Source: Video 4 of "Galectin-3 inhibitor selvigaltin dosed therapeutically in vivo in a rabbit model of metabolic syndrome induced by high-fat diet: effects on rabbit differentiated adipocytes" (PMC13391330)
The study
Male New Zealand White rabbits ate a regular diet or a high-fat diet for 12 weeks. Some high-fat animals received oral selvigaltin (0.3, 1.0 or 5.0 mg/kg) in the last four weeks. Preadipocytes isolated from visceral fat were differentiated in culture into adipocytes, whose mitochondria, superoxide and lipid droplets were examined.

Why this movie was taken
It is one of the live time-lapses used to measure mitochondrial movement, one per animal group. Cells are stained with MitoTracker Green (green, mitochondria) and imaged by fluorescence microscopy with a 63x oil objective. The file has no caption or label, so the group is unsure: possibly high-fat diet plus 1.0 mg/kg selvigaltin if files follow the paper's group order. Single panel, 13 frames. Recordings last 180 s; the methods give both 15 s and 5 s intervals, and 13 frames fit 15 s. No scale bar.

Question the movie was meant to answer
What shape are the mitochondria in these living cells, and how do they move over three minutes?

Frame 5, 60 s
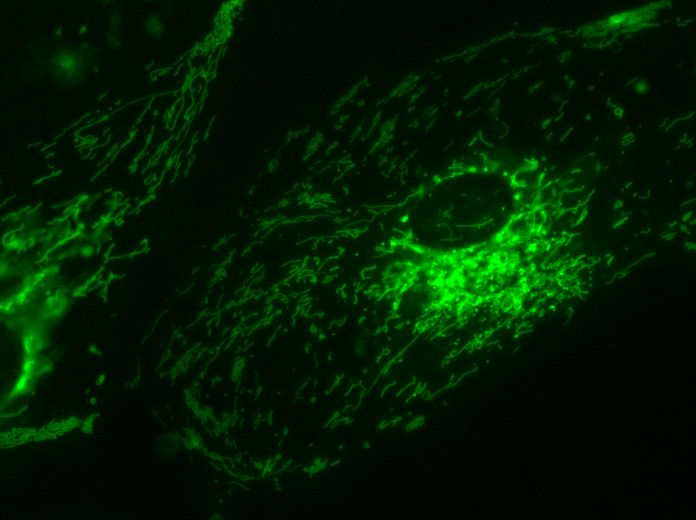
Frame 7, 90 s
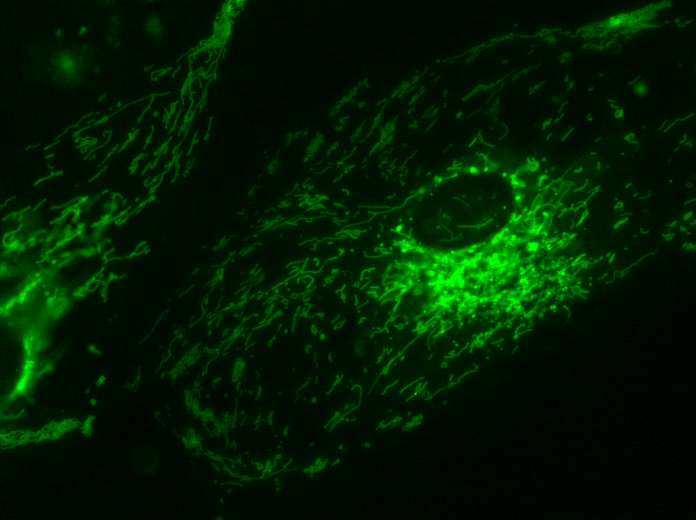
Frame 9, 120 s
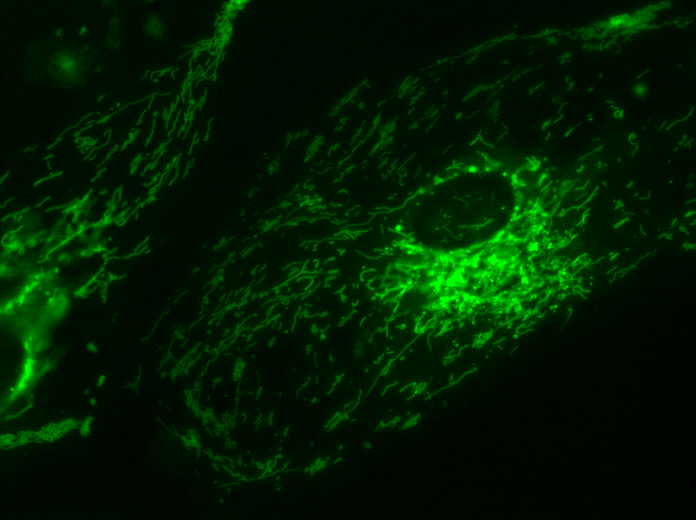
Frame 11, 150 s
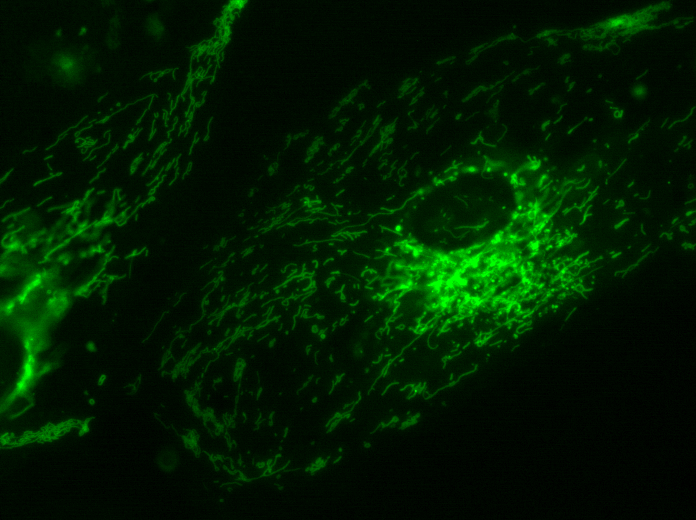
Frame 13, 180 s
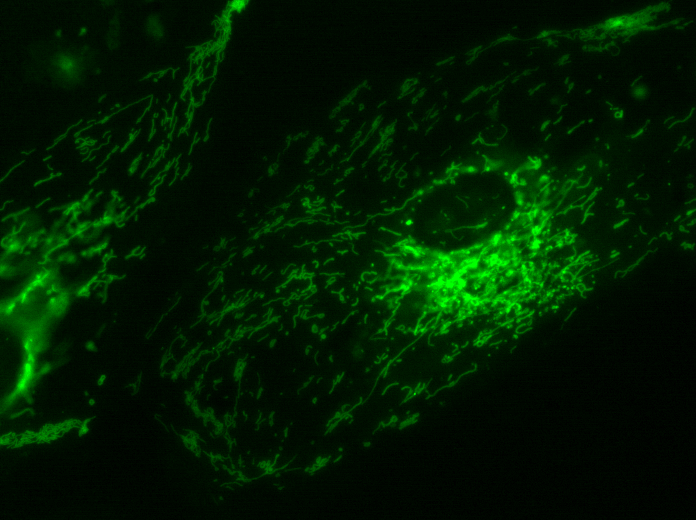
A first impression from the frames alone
One mitochondrion repeatedly reaches, releases and re-reaches the same partner. The thread touches or nearly touches the partner at about 60, 105, 135 and 180 s. Between contacts there are clear gaps, and the thread goes slack or curls at 150-165 s before straightening again (frames and notes). Contact returns every 30-45 s along the same line although the partner has itself slid outward. Known: kinesin pulls mitochondrial tubules along microtubules, and transient fusion exists. Inference: a motor intermittently pulls the tip along one persistent track against elastic recoil. The slack-then-taut cycle points to tension build-up and release rather than chance encounters. Fusion is not shown.

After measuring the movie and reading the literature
A mitochondrial thread repeatedly touches its neighbour
In one living cell grown from rabbit fat, a thin mitochondrial thread touched, or came too close to tell from touching, the same neighbour in four of nine frames between 60 and 180 seconds with clear gaps between, and it did so whenever it was long enough to reach.

What is untested comes first: no microtubule label, second dye, faster imaging or perturbation exists here, so motor, tension and fusion cannot be judged. What follows concerns one thread and one partner in one cell.

At the lower left of the bright perinuclear mass a thin mitochondrial thread grows outward during the first minute and meets a branched, hooked neighbour. After drift removal, the easiest path from thread base to neighbour is unbroken in 4 of 9 frames, at 60, 105, 135 and 180 s. It is interrupted by gaps of 3 to 14 pixels in the other five. None of those five gaps closes in 12 analysis settings; the four contacts appear together in 5 of 12, and stricter settings lose them because the thread is dim. The reader's contact times are right. An earlier meeting with another arm of the partner at 15 s was missed, and the 135 s contact is a sideways kink to the partner's end, so 'same line' holds for three of four.

Contact occurs in 4 of 4 frames when the thread is at least 31 pixels long and 0 of 7 when it is 28 or shorter, though the tip is read at the contact, so this is partly circular. A shuffle of partners between frames gave P=0.33, but that is the lowest value it could give, so it does not decide between targeting and chance. Simple reach is enough and is the plainer account.

The slack phase is real: at 165 s the thread is folded and brighter, and by 180 s straight. Signal in no-contact frames is unrelated to thread extent, which fits folding, but it varies by 14% and drifts upward, so conservation is not proven. Folding shows slack, not stored tension.

In Videos 1, 2, 3 and 5 a permissive survey finds pairs with three or more contact episodes in 30 of 162, 20 of 118, 80 of 349 and 45 of 185, against 19 of 151 here. These are upper bounds. One Video 1 pair visibly parts and nearly rejoins; no full counterpart was found.

The paper gives mean speeds, lengths and cristae, not such events. The nearest known work is KIF5B-driven tubules that extend, retract and fuse, with tubule retrieval under force and fusion-fission pairs on this timescale. What remains new is a clear example in this cell type. Photoactivated matrix and a microtubule label at one frame per second would decide whether each touch is a fusion and whether one track is shared.

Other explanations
1. Repeated transient fusion and fission at one site: for, signal is continuous in 4 frames and the f10 bridge looks attached and kinked; against, nothing decisive, since one dye in widefield cannot separate fusion from touch or overlap. About 20%.
2. Motor pulling against elastic recoil with tension build-up (the reader's mechanism): for, slack then taut; against, 1 of 1 large retraction (f12) is a fold, where recoil alone predicts a short straight thread, and 15 s sampling cannot show a saw-tooth. About 12%.
3. Persistent unseen tether or shared track that brings the tip back: for, f10 sideways bridge; against, gap up to 13.6 px at f12; the shuffle test has no power either way. About 7%.
4. Artefact (drift, focus, dim link below detection, swapped threads): against, registered frames, 0 of 5 gap frames joined in 12 settings, base of the thread followed from f2. About 1%. A link thinner than detection cannot be fully excluded.

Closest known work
Nearest opened: PMC7478960, dynamic tubulation: thin tubules rapidly extended and retracted by KIF5B on microtubules, then fusing. Same: thin tubule, extension, retraction, meeting a neighbour. Differs: cell types; the passages read do not count repeated contacts with one partner. Left as new: only a worked example in a rabbit fat-derived cell with four contacts by one thread.
PMC10998583 (opened): pulled-out tubules that retrieve, divide or fuse; few after nocodazole. Differs: focus on tail fission.
PMC3359327 (opened): HeLa and MEF fusion-then-fission and fission-then-fusion within 285 s. Same timescale; differs: no single thread followed on a track.
PMC3486901 (opened): tip-to-tip and tip-to-side model, noting that cytoskeleton may briefly correlate tips made by a recent division. Differs: model.
Cell Research 2015 tubulation and EMBO Journal 2009 kiss-and-run papers: guessed ids not available, not read.

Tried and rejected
- Shuffle test as evidence against targeting: withdrawn, as its lowest attainable P is 0.33.
- Strict conservation of thread material: withdrawn; 14% variation and upward trend. Contact frames excluded because partner signal enters the mask; the f12 loop was not fully traced, so its per-length value is inflated.
- First contact survey gave no output (apparently timed out); rewritten version recovers the focal pair with 4 episodes, but viewed hits include flicker and crowded neighbours, so counts are upper bounds.
- Treatment comparison: one movie per group and unsure labels.
- A 30-45 s period: four contacts at 15 s sampling cannot establish one.

